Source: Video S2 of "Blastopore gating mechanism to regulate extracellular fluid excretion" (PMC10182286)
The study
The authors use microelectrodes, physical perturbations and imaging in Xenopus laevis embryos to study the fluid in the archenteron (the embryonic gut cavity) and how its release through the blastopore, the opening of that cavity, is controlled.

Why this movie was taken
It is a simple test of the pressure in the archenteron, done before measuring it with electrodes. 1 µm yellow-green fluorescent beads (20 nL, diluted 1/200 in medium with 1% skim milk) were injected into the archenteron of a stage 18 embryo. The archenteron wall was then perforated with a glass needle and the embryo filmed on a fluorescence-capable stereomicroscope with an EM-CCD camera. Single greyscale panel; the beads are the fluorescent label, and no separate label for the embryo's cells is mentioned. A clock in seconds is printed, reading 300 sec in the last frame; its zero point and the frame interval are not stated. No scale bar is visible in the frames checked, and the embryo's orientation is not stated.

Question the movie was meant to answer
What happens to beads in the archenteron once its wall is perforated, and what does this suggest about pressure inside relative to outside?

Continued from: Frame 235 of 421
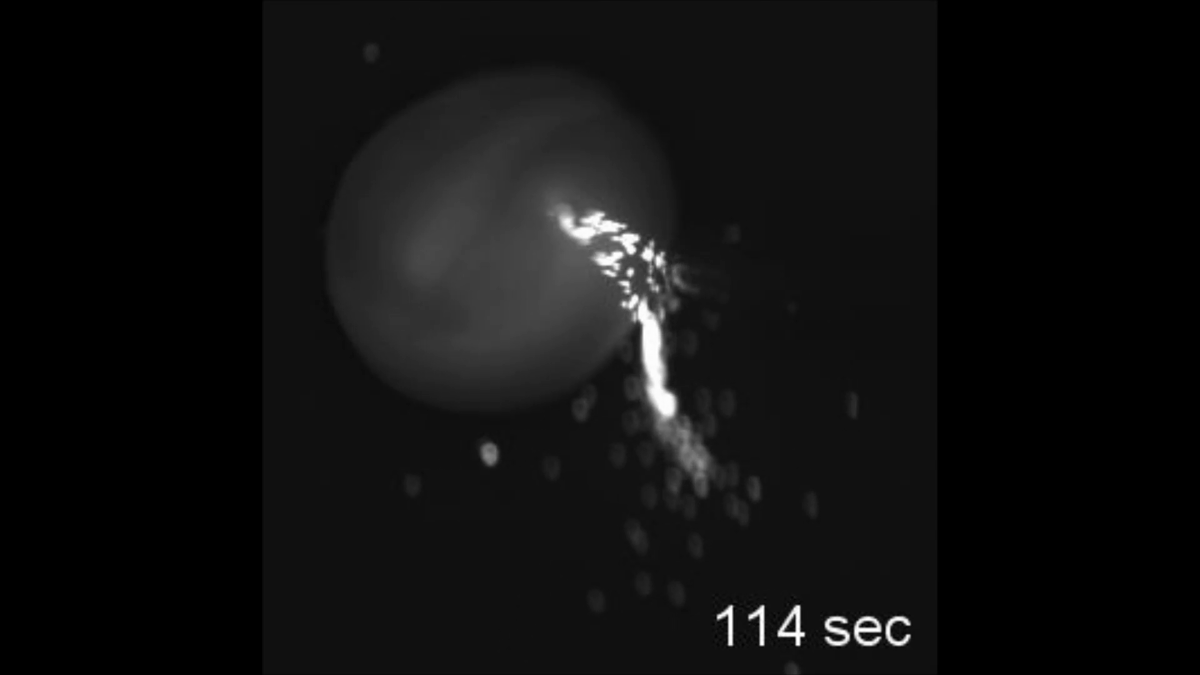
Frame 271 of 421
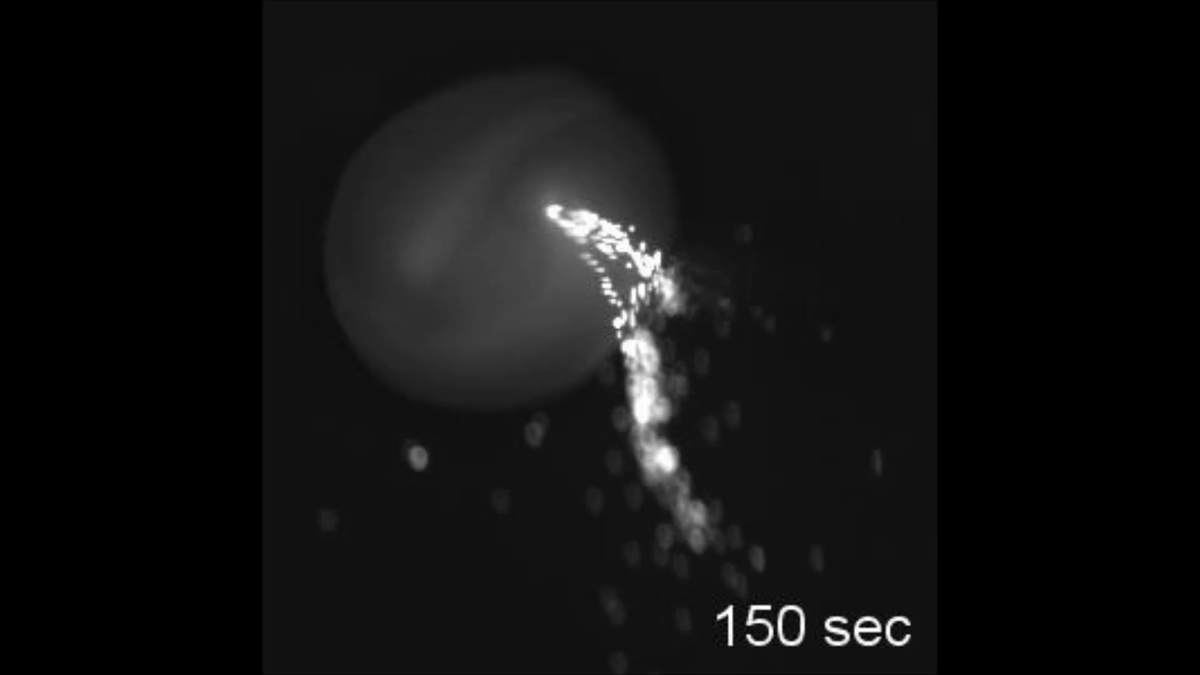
The archenteron is still losing fluid to the medium, and the wound remains open at 150 sec. Delivery through it is uneven: compact clumps sit just downstream of the hole at 126 and 138 sec, when the hole itself is dimmer, and beads fill it again by 150 sec. Patchily mixed lumen contents could produce this at steady flow. Yolk or milk briefly catching in the hole is another possibility, and beads alone cannot separate the two.

Over the flank the stream now divides around a bead-poor gap, and its beads move at only about 4–5 µm per second at the assumed embryo size. By 150 sec the inner lane is a file of separate small spots, so that path is probably being fed less densely. Outside, the cord widens and loosens while its knot moves about 6 µm per second. Most isolated beads drift about as fast, and the one passing the far side of the embryo was still moving at over 20 until about 143 sec, so cord speed says little about lumen pressure. Continued renewal at the hole is the stronger evidence for outward flow. The embryo stays about 5% shorter than at the start but shrinks little further, which fits a lumen that has already lost most of the volume it will lose.

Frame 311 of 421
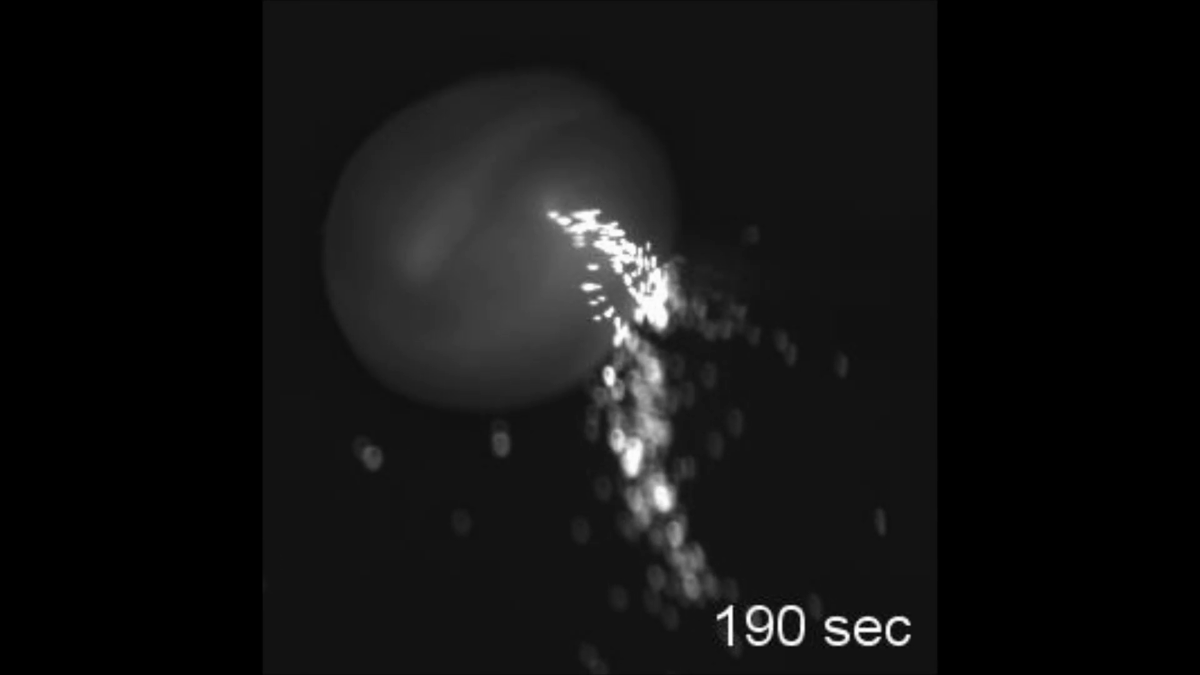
The archenteron is still releasing beads at 190 sec, but its supply seems to be thinning. The hole has dimmed to a small spot since 150 sec, and beads just downstream are more separate. The fluid may carry fewer beads, or outflow may be slowing as the wall relaxes, the hole narrows or debris catches. Bead number alone cannot decide, but flank beads have slowed to about 3 µm per second at the assumed embryo size, which favours weaker flow.

The inner lane bows outward and the bead-poor gap widens. In the outer lane, beads crowd at the body edge. They may be slowing there or sticking to the embryo's surface, but where the flank curves away, beads moving along the line of sight also look crowded.

The cord's knot has slowed from about 6 to 4 µm per second while the cord loosens into separate beads. Isolated beads move at similar speeds but in diverging directions, so currents in the medium, perhaps stirred by the sinking plume, probably dominate there. The embryo is 5–6% shorter than at the start, barely less than at 150 sec, so little further deflation accompanies this slow release.

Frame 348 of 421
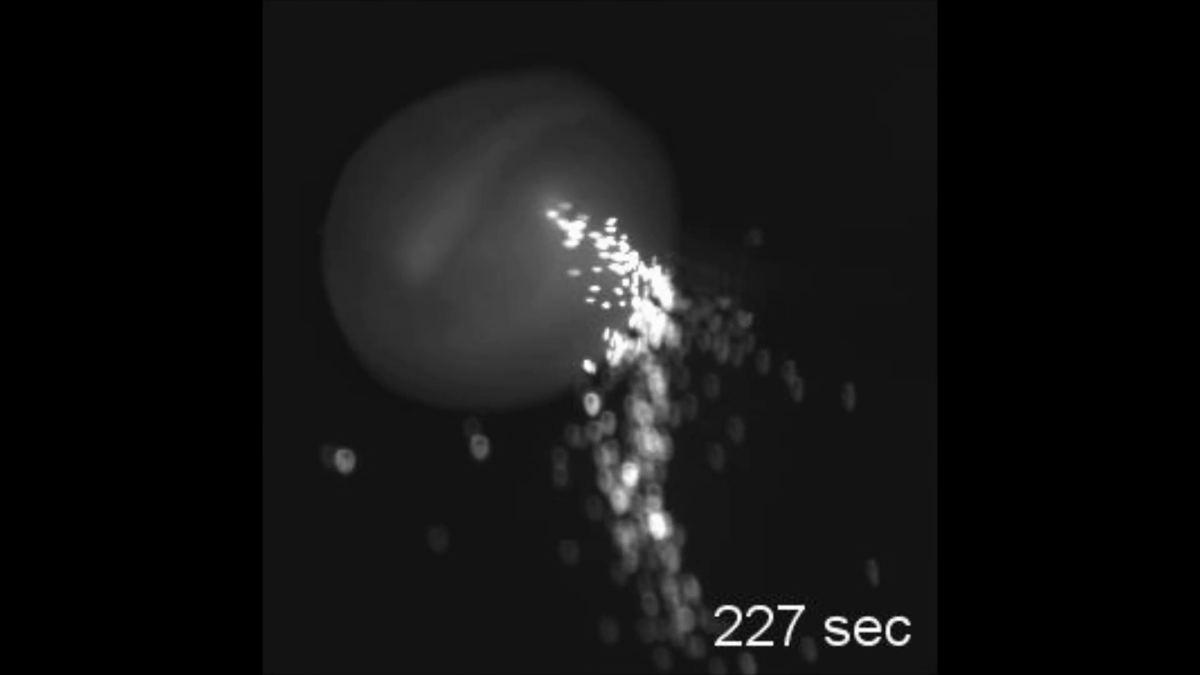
The archenteron is still expelling beads at 227 sec, in small batches rather than a steadily failing trickle. The hole is nearly empty at 196 sec, but fresh clumps appear there at about 202 and 215 sec, and the second moves onto the flank. The thinning seen at 190 sec was therefore at least partly another lull. The second clump leaves the hole at only about 5 µm per second at the assumed embryo size, and the typical bead near the wound at about 2, which hints that outflow is weakening, perhaps as the wall relaxes.

Sparse beads re-enter the gap between the lanes, and the pile at the body edge extends to meet the inner lane, so beads are still being carried along the whole width of the stream.

The cord slows to about 3 µm per second, within the 2–5 µm per second of most isolated beads, so it still reveals little about lumen pressure.

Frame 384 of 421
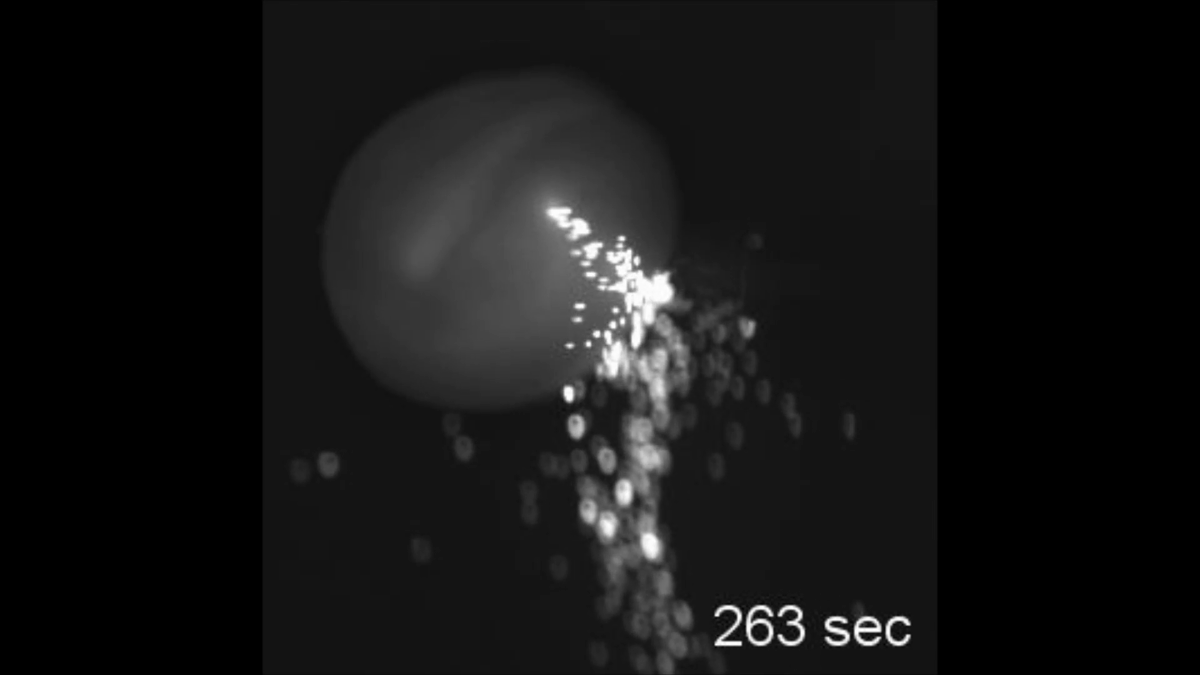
The archenteron is still giving up beads more than four minutes into the recording, and the supply now looks steadier than the batches I described up to 227 sec. Short clumps keep occupying the hole and the flank just below it, so wound contraction or debris has not sealed it, although most beads close to the hole advance only about 1 µm per second at the assumed embryo size. This slow phase is weaker evidence for pressure than the early outflow: dense milky fluid could drain while medium enters through the same hole, and inflowing medium carries no beads to show it.

At the body edge, the lower part of the pile loosens into separate beads, while its outer knot stays bright in almost the same place. Some beads there may have stuck to the embryo's surface, though constant replacement would look alike.

The cord drifts at 2–3 µm per second, similar to many isolated beads, so currents and sinking probably dominate there. The embryo is about 6% shorter along one axis than at the start but hardly changes now, so any volume leaving in this phase is small or replaced.

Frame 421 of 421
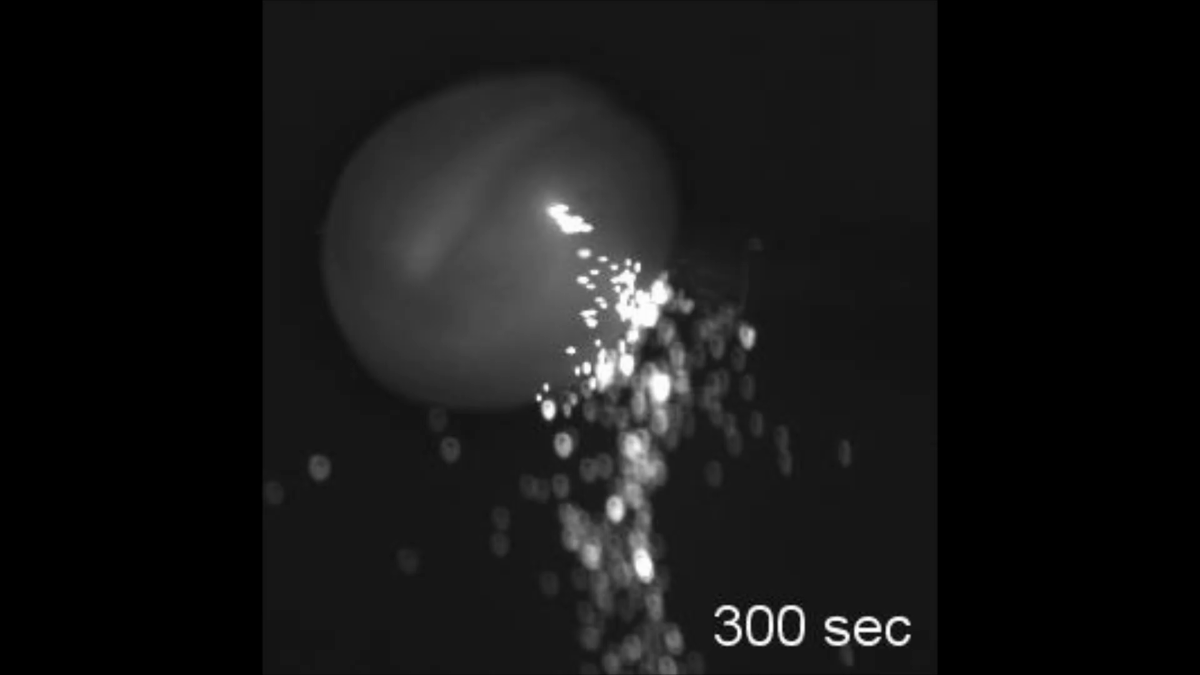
The archenteron's outflow has become very slow by 300 sec, but its contents still reach the wound. Beads have packed into a short file at and just below the hole that advances at less than 1 µm per second at the assumed embryo size, while those farther down the flank move off at about 2 and leave a sparse stretch behind. Falling pressure as the wall relaxes could explain this, as could beads catching in milk, yolk or the narrowing wound. Because the downstream beads move faster than the file, outside currents or sinking probably carry them now.

The outer knot I thought might be stuck has partly spread down the body edge, so at least some of its beads are mobile. The cord still drifts at 2–3 µm per second, within the 2–4 µm per second of most isolated beads.

Overall, the early, fast, directed loss supports a lumen pressure above outside. The late drift adds little, and the movie cannot give the pressure's size, or separate the embryo's own pressure from the injected volume. The embryo ends about 6% shorter along one axis with its width nearly unchanged, which suggests that part of the lumen's volume has gone.

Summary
A neurula's archenteron is a closed-in fluid space. Its epithelial wall and narrow blastopore can hold pressure, probably generated by ion and water transport into the cavity. After the title card, the embryo appears at 0 sec with a bead-bearing patch at the perforation and the medium dark. The patch reaches the nearest body edge by 5 sec, and other beads are already outside. At an assumed 1.3 mm embryo size, flank speed falls from about 70–100 µm per second to about 10 by 36 sec, when a clump bursts from the hole at about 60 and a band covers the flank by 57 sec. Speed then declines to about 15 at 74 sec, 8 by 114 sec and 2–3 after 190 sec, while clumps keep coming, probably because beads are unevenly mixed in the lumen. At 300 sec beads at the hole advance less than 1 µm per second, which suggests a spent pressure difference or partial blockage. Beyond the body edge, currents and sinking probably dominate.

The embryo shortens along one axis by about 3% at 74 sec, 5% at 114 sec and 6% at 300 sec, so most of the change accompanies the fast outflow.

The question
The movie answers the first part clearly: beads leave the embryo through the perforation and continue to emerge for minutes (22 sec, frame 143; 190 sec, frame 311). It answers the second part only partly. Early movement directed away from the wound is too fast for diffusion or the roughly 2.5 µm per second of gut-roof ciliary flow [PMC3772795], and the burst at 36 sec speeds up beads at the wound but not a distant one. Both support a higher pressure inside than outside. The slowing by 300 sec (frame 421) fits pressure running down, but clogging would look similar. The movie gives no pressure value, and it cannot separate the embryo's own pressure from the injected 20 nL or needle squeezing. Dense milky fluid draining out could also contribute, especially late. This movie has no unperforated or pressure-relieved control, but in a companion movie (Video S3) an embryo impaled by a microelectrode shows no visible leak and keeps its outline for 77 sec. The authors' electrode measurements put archenteron pressure near 10 Pa.

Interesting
1. The embryo shortens while its width changes by only 1–2%, and the bright crescent away from the wound dims, mostly between 31 and 114 sec. The lumen may be deflating and losing beads there. If the hidden dimension stayed constant, a 6% shortening would mean some 60–70 nL lost, more than was injected. Confidence is moderate for the shape change and low for the volume, because the body could roll or widen out of view. Membrane-labelled embryos imaged in 3D, with a sham wound, would measure lumen volume.

2. The wound still passes beads after about five minutes, although wounded-cell lysate makes *Xenopus* ectoderm contract into neurulation [PMC12516192]. Outflow may hold it open, or the deep endoderm may close slowly; vegetal endoderm did not contract in that study. I am confident that it passes beads, but unsure why. Imaging actin around the hole, with and without prior release of lumen pressure, would test this.

3. Release comes in clumps, and the one at 36 sec is faster than the flow before it. Patchy mixing alone explains the later clumps but not that speed-up, which suggests a plug giving way or a tissue contraction. Confidence in the pattern is high, and in its cause low. Co-injecting a soluble dye without milk, while recording lumen pressure, would separate them.

